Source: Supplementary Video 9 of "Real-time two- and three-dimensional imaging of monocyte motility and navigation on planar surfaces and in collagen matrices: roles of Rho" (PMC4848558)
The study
The authors film primary human blood monocytes on flat surfaces and in loose or dense collagen type I gels, and use inhibitors to test what Rho, its kinases (ROCK) and nonmuscle myosin II do in cell shape and movement.

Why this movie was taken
It shows a living monocyte in a loose collagen matrix (0.8 mg/ml) treated with the ROCK inhibitor Y-27632 (30 µM). Green is Alexa Fluor 488-conjugated anti-CD14 antibody, which labels the monocyte; the collagen is not labelled. Single panel; the grey side bars are not data. Each image is a spinning disk confocal extended-focus projection of 17 planes, 1 µm apart, so depth is flattened. One timepoint every 2 min, for 26 min; each timepoint is repeated over many video frames. No clock is printed. Scale bar 10 µm. It is not stated whether a chemoattractant gradient was present.

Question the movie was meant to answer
What shapes and protrusions does the cell show over time with ROCK inhibited, and does its position change?

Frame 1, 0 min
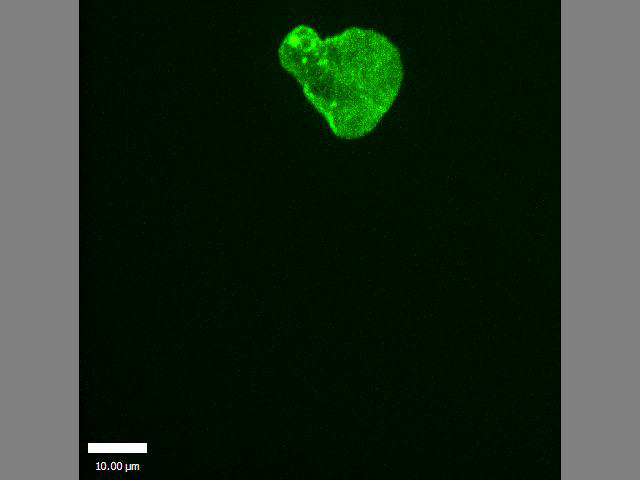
A human blood monocyte sits in a loose mesh of collagen I fibres, which are unlabelled and so invisible here. Anti-CD14 antibody outlines the cell by binding a GPI-anchored receptor on its plasma membrane, so the signal reports membrane rather than actin or myosin. A migrating leukocyte normally pushes its front out by actin polymerisation, while Rho activates ROCK, which raises myosin light-chain phosphorylation. The resulting myosin II contraction tenses the cortex, pulls in the rear and helps squeeze the nucleus through gaps. Y-27632 blocks ROCK, so the movie asks which shapes and protrusions remain when that contraction is weakened, and whether the cell can still change position.

The cell is already asymmetric rather than round. It spans about 20 µm, with a broad, smooth-edged lobe on one side and a narrower knob on the other. The broad lobe could be a spread, lamella-like protrusion and the knob the cell body or rear, but one flattened frame cannot establish direction of travel. CD14 is fairly even over the lobe and concentrated in spots in and near the knob, probably membrane folds or vesicles carrying internalised antibody. No long, thin tail or branched processes are visible yet.

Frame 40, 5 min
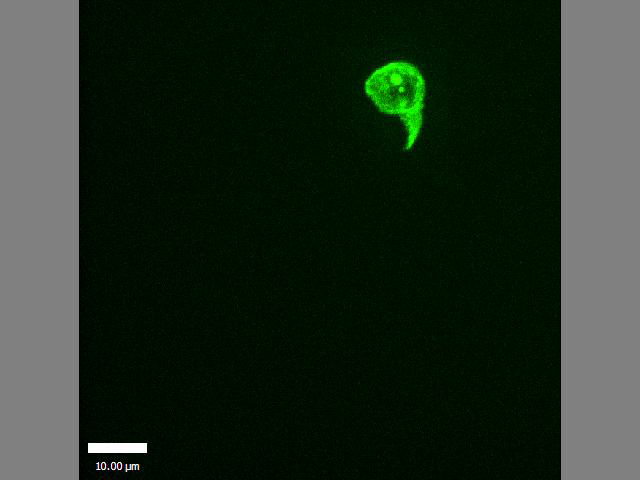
The monocyte has folded up its broad lobe and moved its body toward the side that lobe occupied, so weakened ROCK signalling has not stopped rapid reshaping. Most of the lobe is lost in the first 2 min, leaving ruffled membrane and a smaller lobe. By this timepoint, the fourth of the 2-min series and so 6 min into the recording, a rounded body carries one tapering process about 6 µm long. The cell's footprint has shrunk to roughly a third of its starting area; some membrane may be stacked in depth or outside the 17 planes. Loss of actin support or adhesion could collapse the lobe, and myosin driven by other kinases such as MLCK may still help.

The brightest CD14-rich spot, probably internalised antibody, stays with the body and travels about 18 µm, while the cell's overall centre shifts about 10 µm, most of it in the last 2-min step. This supports the lobe as a leading protrusion, although gel drift cannot be excluded without labelled collagen.

The process points sideways to this displacement and its tip has moved too, so it need not be a rear tail stuck to the matrix; it could be a remodelled lobe or a new protrusion.

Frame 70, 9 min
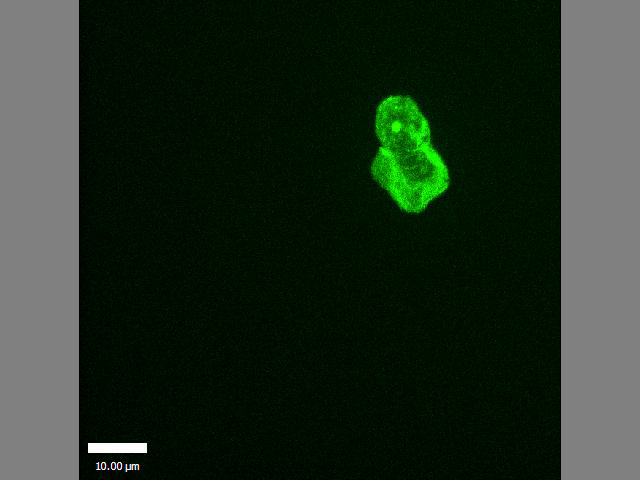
The monocyte has turned and is moving along the direction its tapering process pointed, which suggests that this process was a narrow new front, or the site of one, rather than a tail. In the next 2-min step (8 min into the recording), a fan about 12 µm wide with CD14-rich folds occupies that site, its edge about 6 µm beyond the old tip, while the rear and the brightest spot barely move. In the following step (10 min, now), the front gains roughly 5 µm, the rear follows by a similar distance and the spot travels about 8 µm.

This extend-then-follow sequence argues against simple gel drift. A companion 3D reconstruction that matches this cell at 8 min shows a thick rounded body with thin folded sheets at its front, joined along ridges. Neutrophil-like cells build similar free-standing, Arp2/3-dependent sheets in collagen without ROCK inhibition (PMC5614560), so Arp2/3 probably drives this fan too, and the sheet need not be an effect of the drug. The rear comes in without a long tail; residual myosin activity, membrane tension or weak adhesion may suffice in this loose gel.

The neck behind the folded front was already present at 8 min and is scarcely narrower than the rear itself, both about 9–10 µm. It may simply be the junction between body and sheet; squeezing through a collagen gap is possible, but neither fibres nor nucleus are labelled.

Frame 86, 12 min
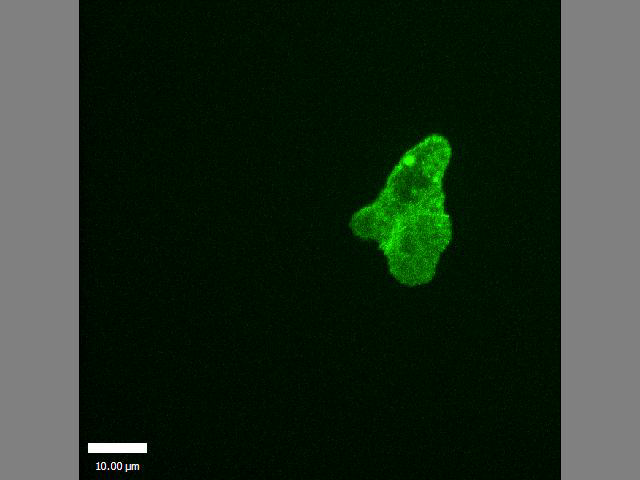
The monocyte's front is now outrunning its rear, so the cell stretches while continuing along its new axis. In one 2-min step the leading edge has gained about 12 µm and the rear about 6–7 µm, lengthening the cell from roughly 21 to 26 µm. Protrusion, probably actin-driven, is therefore still vigorous with ROCK inhibited. Rear retraction lags, as weakened myosin contraction could cause, but it has not failed: the rear has narrowed to a blunt end without a long tail, and the CD14-rich spot has come along by about 6 µm.

The front has become a broad lobe with dimmer, more even CD14, suggesting that its earlier folds have partly opened out and supplied membrane for the extension. A companion 3D reconstruction that matches this cell at 12 min shows the lobe as a thin, curved sheet extending from a thick, rounded body. A side lobe about 5 µm long projects near it and appears to be a flat flap of the same sheet, so it is more likely a competing front than a spherical bleb; reduced cortical tension could permit it.

The waist is hidden in this flattened view but persists in depth, where the sheet meets the body at a constricted bend. The loss of the waist from the outline is therefore not evidence that the rear has cleared a collagen gap.

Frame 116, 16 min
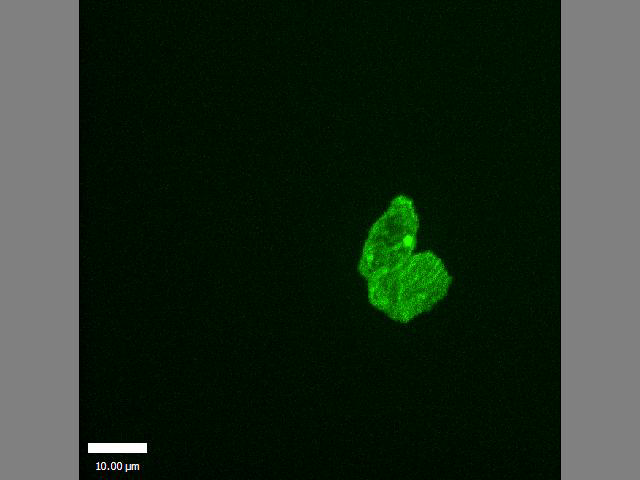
The monocyte completes another extend-then-follow cycle, so with ROCK inhibited its rear lags but still comes in; without an untreated cell here, the lag cannot be assigned to the drug. By 14 min the front gains about 7–8 µm and the rear only about 3 µm, stretching the cell to roughly 30 µm. The competing side lobe is absorbed or reduced to a shoulder as one front dominates. A companion 3D reconstruction that matches this cell at 14 min shows that front as a single thin plate, set at a sharp angle to the thick, rounded body. By 16 min the rear comes in about 7 µm, the CD14-rich spot moves forward about 8 µm, and the cell shortens to roughly 22 µm, still without a long tail. Residual myosin activity or membrane tension, together with released adhesions, could drive this recoil.

The front meanwhile stops advancing, slipping back about 1 µm, and broadens to one side, with CD14-marked folds returning. The arriving body probably bunches up its membrane, and the sideways spread may begin another turn. Indentations separate body and front; the angled join seen at 14 min makes bending between body and sheet a ready explanation, though collagen fibres could also press in.

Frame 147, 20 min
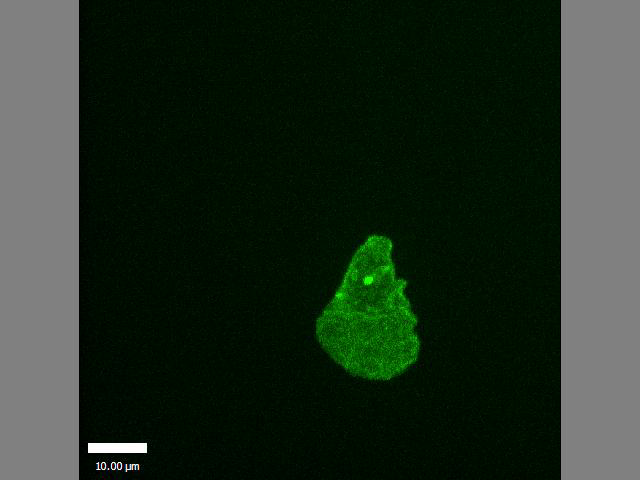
The monocyte folds up its front, then rapidly builds a new one, so ROCK inhibition has blocked neither fast retraction nor vigorous protrusion. By 18 min, the forward edge has withdrawn about 4 µm and the side lobe has largely collapsed, leaving a compact cell about 18 by 14 µm with a strongly CD14-marked rim and folds. During this collapse the cell centre shifts about 5 µm, and the CD14-rich spot about 8 µm, mostly sideways and away from the lost lobe. By 20 min, a smooth fan about 17–18 µm wide has advanced roughly 13 µm beyond the withdrawn edge. Its dimmer, more even CD14 suggests that folded membrane opened out as actin polymerisation, probably Arp2/3-driven, pushed it forward.

The sideways spread seen at 16 min did not become a turn: the body moved the other way, and the new fan then grows mainly along the earlier axis. The rear comes in by about 7 µm in total and tapers to a blunt end rather than a long tail, while the CD14-rich spot ends about 10 µm from its place at 16 min. Residual myosin activity or membrane tension may drive this retraction. Small jagged projections along one flank are probably remnants of the collapsed lobe or local attachments to unseen collagen.

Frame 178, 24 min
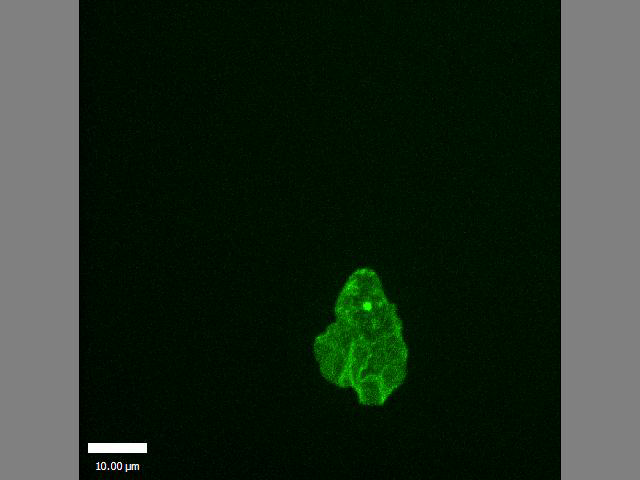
The monocyte pulls its body into the newly built fan, then loses half that fan and builds again, so with ROCK inhibited it still retracts quickly but has trouble keeping one stable front. By 22 min the rear has come in about 7 µm and the CD14-rich spot has moved about 8 µm, shortening the cell from roughly 25 to 18 µm, while the leading edge barely advances. One half of the fan stays smooth, while the other crumples into jagged, CD14-rich folds, probably through local loss of actin support or adhesion.

By 24 min membrane has spread again on the collapsed side, and a blunt process about 4 µm wide leads, advancing the front about 3–4 µm. The rear slips back nearly 2 µm and the spot about 4 µm, so net progress is modest. Weakened contraction may let the body relax backward, though cytoplasmic flow could also carry the spot. CD14-marked ridges between the lobes probably mark folds or overlapping sheets, flattened together by projection.

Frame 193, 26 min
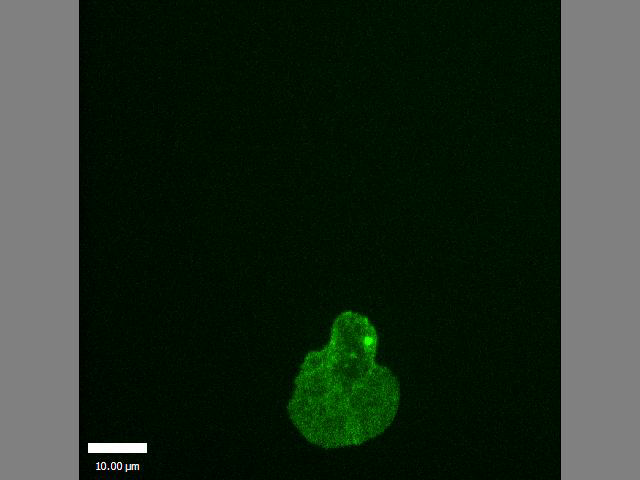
The monocyte has merged its competing lobes into one broad front and moved its whole body forward, so the divided front and backward slip at 24 min were a passing setback. Front and rear each advance about 7 µm and the CD14-rich spot about 6 µm, keeping the cell near 24 µm long. Protrusion and retraction therefore balance over these 2 min rather than visibly alternating.

The ridges between the lobes have largely gone, and a smooth fan about 19 µm wide carries dimmer, more even CD14. Folded membrane has probably opened out as actin polymerisation pushed the sheet forward. The rear is now a rounded knob about 8–10 µm wide behind a sharp shoulder. As in the thick-body, thin-sheet form seen in 3D at 12 and 14 min, this may be the body not yet drawn into the fan; it could also be held in a collagen gap.

Added together, the steps from 8 min onward move the rear roughly 42 µm in 18 min, about 2.3 µm/min. In this loose gel, ROCK inhibition did not stop this cell from migrating or retracting its rear; without an untreated cell here, any slowing cannot be judged.

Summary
The monocyte extends broad sheet-like fronts, probably by Arp2/3-driven actin polymerisation, and then brings in its body and rear, even with ROCK inhibited. Times here follow the 2-min acquisition, so the views labelled 5 and 9 min are the 6 and 10 min timepoints. From 0 to 6 min it folds up a broad lobe and shifts its body toward that side. By 10 min it has turned and moves along a new axis. It stretches to about 26 µm at 12 min and 30 µm at 14 min, then the rear catches up, shortening the cell to about 22 µm at 16 min. The front withdraws and the body shifts sideways by 18 min, and a new fan about 17–18 µm wide has grown by 20 min. Half of that fan crumples at 22 min, the body slips back slightly by 24 min, and one broad front forms again by 26 min. Companion 3D reconstructions that match this cell at 8, 12 and 14 min show a thick, rounded body with thin sheets at its front. CD14 marks membrane only, so the forces are inferred. Residual myosin activity, membrane tension and weak adhesion could each bring in the rear despite weakened ROCK signalling.

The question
This cell alternates between compact shapes with folded membrane and elongated shapes with broad, smooth-edged fans or lobes. It also forms a short tapering process (6 min), a shallow neck (8 and 10 min), competing lobes (12, 16 and 24 min) and a rear that is blunt or rounded (20 and 26 min). Long tails and branched processes are not seen. Its position clearly changes: its centre ends about 53 µm from where it began, mostly along one axis after 6 min, and its rear advances at about 2.3 µm/min from 8 min onward. The movie answers both parts clearly for this cell. It cannot show what ROCK inhibition changed. Among the companion movies, untreated monocytes in the same loose gel also have broad lobes, but that is a single timepoint; an untreated monocyte filmed in dense gel forms forked fronts and a thin tail, but gel density differs too. Nor can it show whether the movement follows a gradient.

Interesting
First, fans repeatedly crumple into CD14-rich folds, then smooth sheets reappear. From 18 to 20 min the footprint grows by about 60% while mean CD14 falls by about a quarter, as unfolding would produce. I am moderately sure of the folding but unsure that folds store membrane for the next protrusion, since flattened depth alters brightness and the smooth fronts dim by nearly half over the movie, possibly through bleaching. Neutrophil-like cells in collagen build thin free-standing sheets that need Arp2/3, yet they can migrate without them (PMC5614560). A membrane dye with F-actin imaging in full 3D, with and without an Arp2/3 inhibitor, would test whether these fans drive migration or steer it.

Second, a CD14-rich spot stays in the body behind the front throughout most of the movie. It may be an endosome holding antibody-bound CD14, perhaps near the centrosome. That identity is a guess; acid-stripping surface antibody and labelling endosomes and tubulin would test it.

Third, a constricted bend joins the rounded body to its front sheet in depth at 12 min, although the flattened outline shows no waist, and the join is sharply angled at 14 min. The neck and the sharp-shouldered knob at 26 min may therefore be the junction between thick body and thin sheet. They could instead mark a nucleus delayed at collagen gaps when contraction is weak, but confidence is low. Imaging a DNA dye and collagen reflection in untreated, Y-27632-treated and blebbistatin-treated cells, in loose and dense gels, would separate these.

